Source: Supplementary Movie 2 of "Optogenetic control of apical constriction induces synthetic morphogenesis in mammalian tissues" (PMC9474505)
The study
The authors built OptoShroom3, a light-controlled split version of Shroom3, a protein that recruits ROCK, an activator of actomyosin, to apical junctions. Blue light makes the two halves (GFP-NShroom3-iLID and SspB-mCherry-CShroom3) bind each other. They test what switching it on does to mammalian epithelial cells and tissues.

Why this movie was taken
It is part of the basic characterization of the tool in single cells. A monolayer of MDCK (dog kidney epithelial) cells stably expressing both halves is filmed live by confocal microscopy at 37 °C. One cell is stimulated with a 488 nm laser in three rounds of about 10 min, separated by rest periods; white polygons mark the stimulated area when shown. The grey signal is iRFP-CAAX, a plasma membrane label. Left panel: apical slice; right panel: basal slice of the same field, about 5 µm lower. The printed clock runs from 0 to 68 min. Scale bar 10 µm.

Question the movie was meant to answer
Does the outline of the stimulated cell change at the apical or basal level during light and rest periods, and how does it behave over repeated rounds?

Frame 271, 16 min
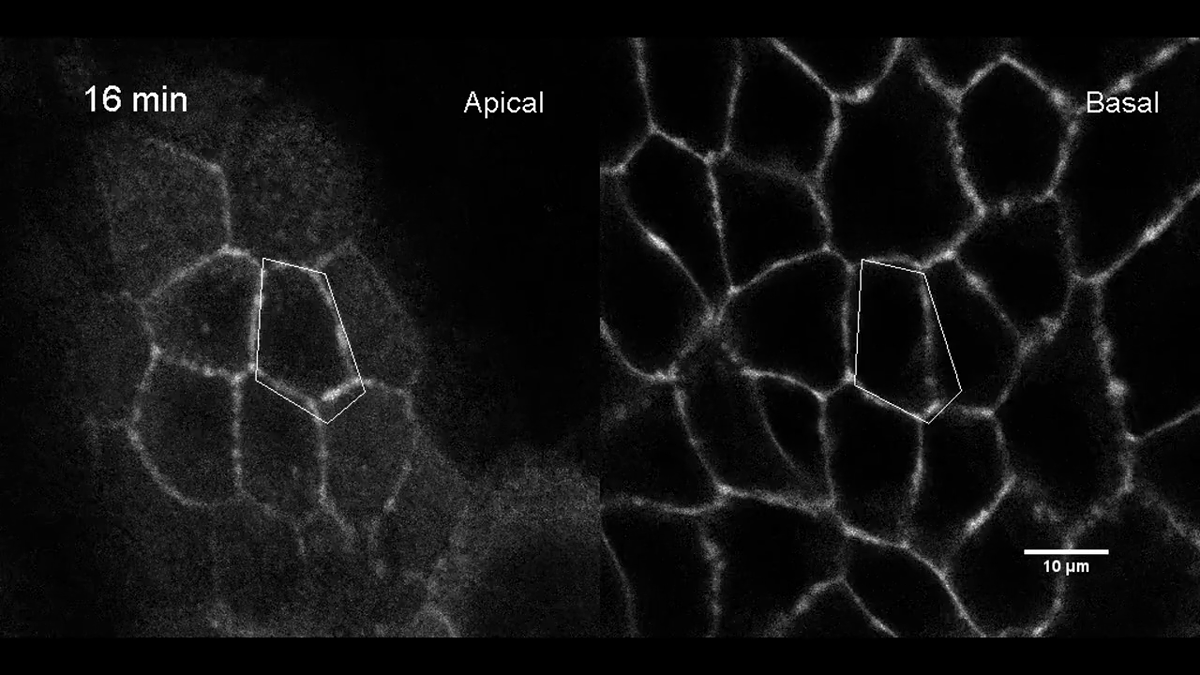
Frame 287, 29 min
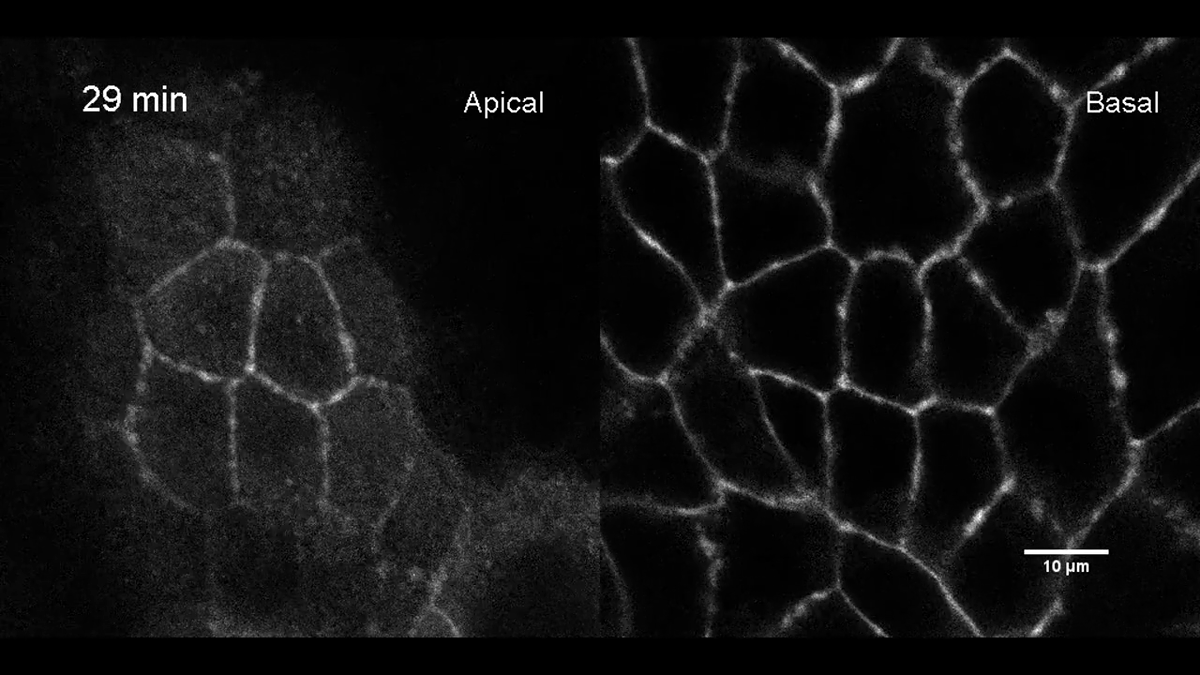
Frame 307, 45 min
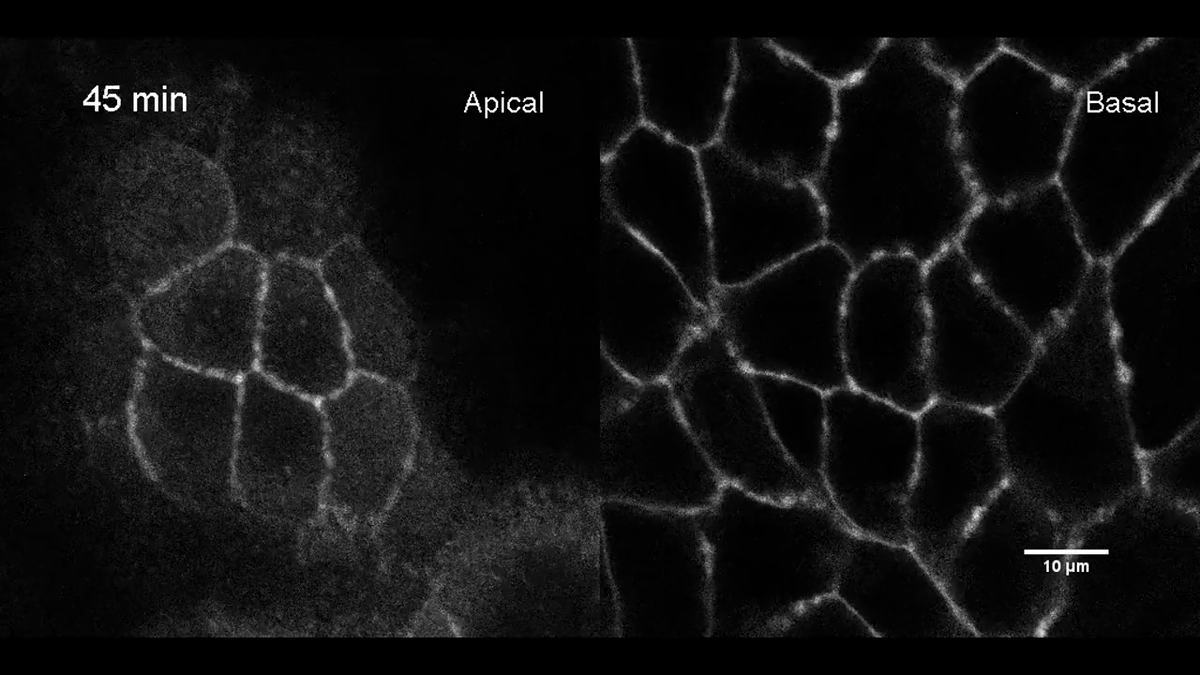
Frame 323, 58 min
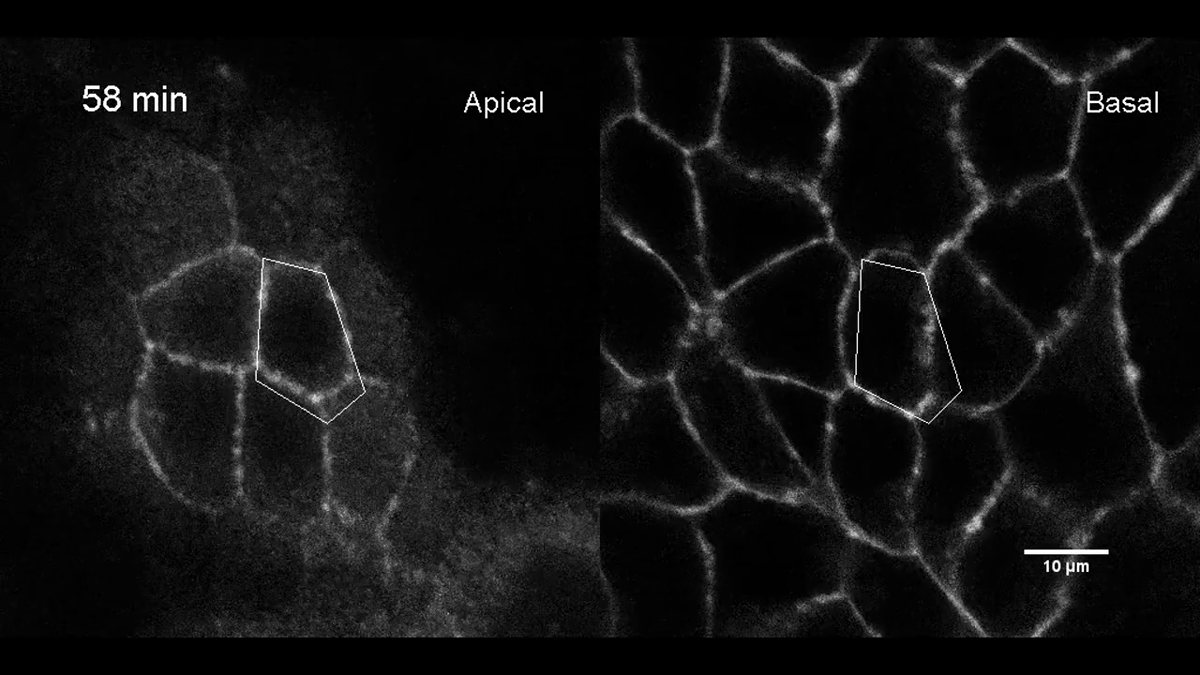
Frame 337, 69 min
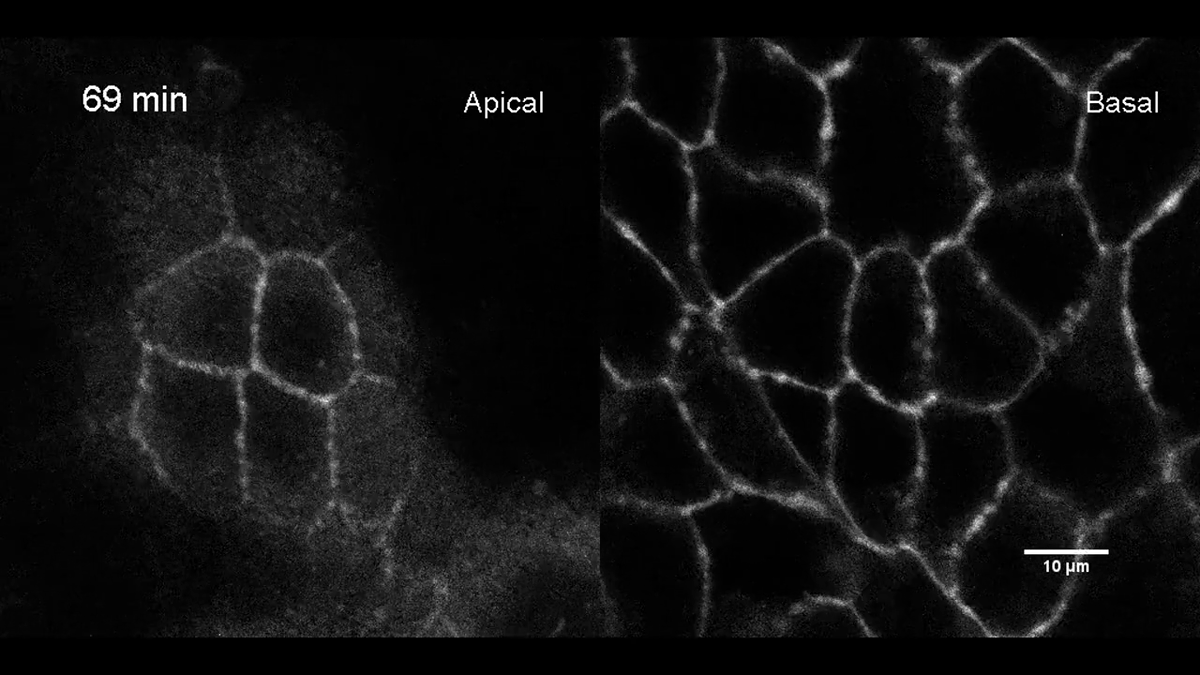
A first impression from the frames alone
The base widens each time the apex constricts, reversing the cell's taper. Earlier measurements give an apical loss of about 23, 20 and 12% in the three light periods, while the basal section widens from about 146 to 166, 159 to 175 and 165 to 170 µm², then narrows as the apex reopens. There is no visible lag between levels. A passive squeeze of cytoplasm from the apex would do this, and so would a loss of basolateral tension if rejoined Shroom3 draws ROCK and myosin toward the apex. The two slices cannot separate these. One focal shift would not readily narrow one level while widening the other.

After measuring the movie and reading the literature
Lower cell section widens as apex contracts
When light makes the top of one kidney cell contract, a section of that cell about 5 µm lower widens at the same time and partly narrows again in the dark, an effect the authors already plot and attribute to material pushed down from the top.

Cause cannot be tested in this movie: there is no z-stack of the lit cell, no live basal myosin, and no single-cell light-only control at the lower level. What follows is one cell, lit three times.

The observation is real. In 3 of 3 rounds the apex shrinks while a section about 5 µm lower widens, then partly narrows in the dark. The apex goes 169, 132, 155, 127, 151, 134, 161 µm² and the lower section 145, 166, 160, 175, 166, 167, 155 µm². On frames without the drawn polygon, at four smoothing scales, the lower pulses stay near +9, +8 and +5%. Loss above and gain below correlate at 0.88 with no lag at one-minute sampling. None of 20,000 phase-randomised series matched this. The apical/lower ratio crosses 1 clearly only in round 1. The third lower pulse slips before the light ends.

None of six unlit cells widens in the lower slice; three shrink slightly in some rounds. The apical slice does carry a light-locked optical change, even in unlit neighbours, suggesting the tissue rises relative to the plane or focus shifts. It may alter amplitudes, but would not readily move one cell's two levels in opposite directions.

Displaced volume is the favoured explanation. The paper measured constant volume and about 10% more height, in group stimulation. Three results limit it. The unlit left neighbour's apex also shrinks in 3 of 3 rounds without widening below. Lit groups did not widen at the base. A frustum between the slices loses 5 to 6% in light, so some volume must go elsewhere. Relaxed basolateral tension remains open: lit, fixed cells keep abundant basal myosin fibres, but these were not quantified, and in the fly furrow basal myosin loss is required for basal expansion. The first reader was right that two slices cannot separate these.

None of this is new. The paper reports a slight basal increase during stimulation and proposes influx from the apex. Fig. 1h plots both areas for eight cells over the same rounds, and Supplementary Fig. 4 plots the ratio. The mean effect is smaller and the mean ratio starts below 1, so reversal of taper describes this cell and not the average. The neighbour's constriction has a counterpart in Fig. 2k.

One caution remains. The 'basal' slice is probably lateral, since cells elsewhere are about 8.5 µm tall. A sidewall bulge, as one simulation predicts, fits as well as a wider base. Stacks of single lit cells would decide.

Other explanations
1. Loss of basolateral tension as ROCK and myosin move apically (about 12%, or a contributor). For: myosin IIb rises at apical junctions after 2 h of light, and in the fly furrow basal myosin loss is required for basal expansion. Against: fixed, lit cells still show abundant basal myosin IIb and F-actin fibres (Supplementary Fig. 3b,d), though basal myosin is not quantified and 2 h is not 10 min. Group stimulation did not widen the base. Untested in this cell.
2. Focus or height shift (about 8% as main cause). For: with light the apical slice gains edge brightness and loses interior haze even in unlit neighbours (lit cell edge 95 to 112, interior 27.6 to 21.6; cell below, edge 70 to 89), so its plane cuts relatively deeper. In the lower slice three unlit cells shrink by up to about 3.5% in some rounds, which a shift could also give. Against: the lit cell's lower section widens by 5-10% while 0 of 6 unlit cells do, and a deeper cut through a cell narrowing downward would shrink both areas. A shift may alter the amplitudes. Lower-slice sharpness changed but did not follow the light consistently (17.1, 14.2, 14.8, 14.6, 16.8, 14.4, 14.5).
3. Polygon or segmentation artefact (under 2%): excluded by polygon-free frames at four scales.
4. Light or heat without the tool (about 3%): the C450V mutant does not constrict or elongate in group stimulation; no single-cell lower-slice control exists.

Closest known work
PMC9474505 (source, opened): same experiment, measurement and explanation. Left over: only that this cell has a larger lower-level rise than the 8-cell mean and starts with its apex wider than the lower section.
PMC6276876 (opened, passages): fly ventral furrow; apical constriction with basal expansion at constant volume, ratio 1.4 to 0.25, and basal myosin loss required. Same: taper reversal and both candidate mechanisms. Differs: embryo, one-way and developmental.
PMC12005724 (opened, passages): cellular Potts model; apical contractility raises pressure and pushes the lateral surface outward into a drop shape. Same: lateral bulge. Differs: simulation.
PMC8896829 (opened, passages): optogenetic actomyosin inhibition in the furrow and a volume-conserving model; no light-driven widening of the kind here in the passages read.
PMC11586522 (abstract in search only, not opened): elongation by viscous shear without closed bases.

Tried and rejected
Polygon and segmentation artefact: polygon-free frames at four smoothing scales give the same pulses.
Chance alignment: 0 of 20,000 phase-randomised series.
Global scale or drift: 0 of 6 unlit cells widen; a light-locked focus or height change in the apical slice remains.
Lag between levels: none at 1 min sampling.
Replication inside the file: the loops are one recording.
Not used because segmentation leaked or was noisy: apical areas of the right, lower, lower-left and lower-right cells; lower areas of T, TL, TR, W and SL. SL, a thin cell, appears to shrink about 4-5% in each round, but its noise is 2.3 µm² on about 80 µm².
Movies 1 and 3 cannot test the effect.

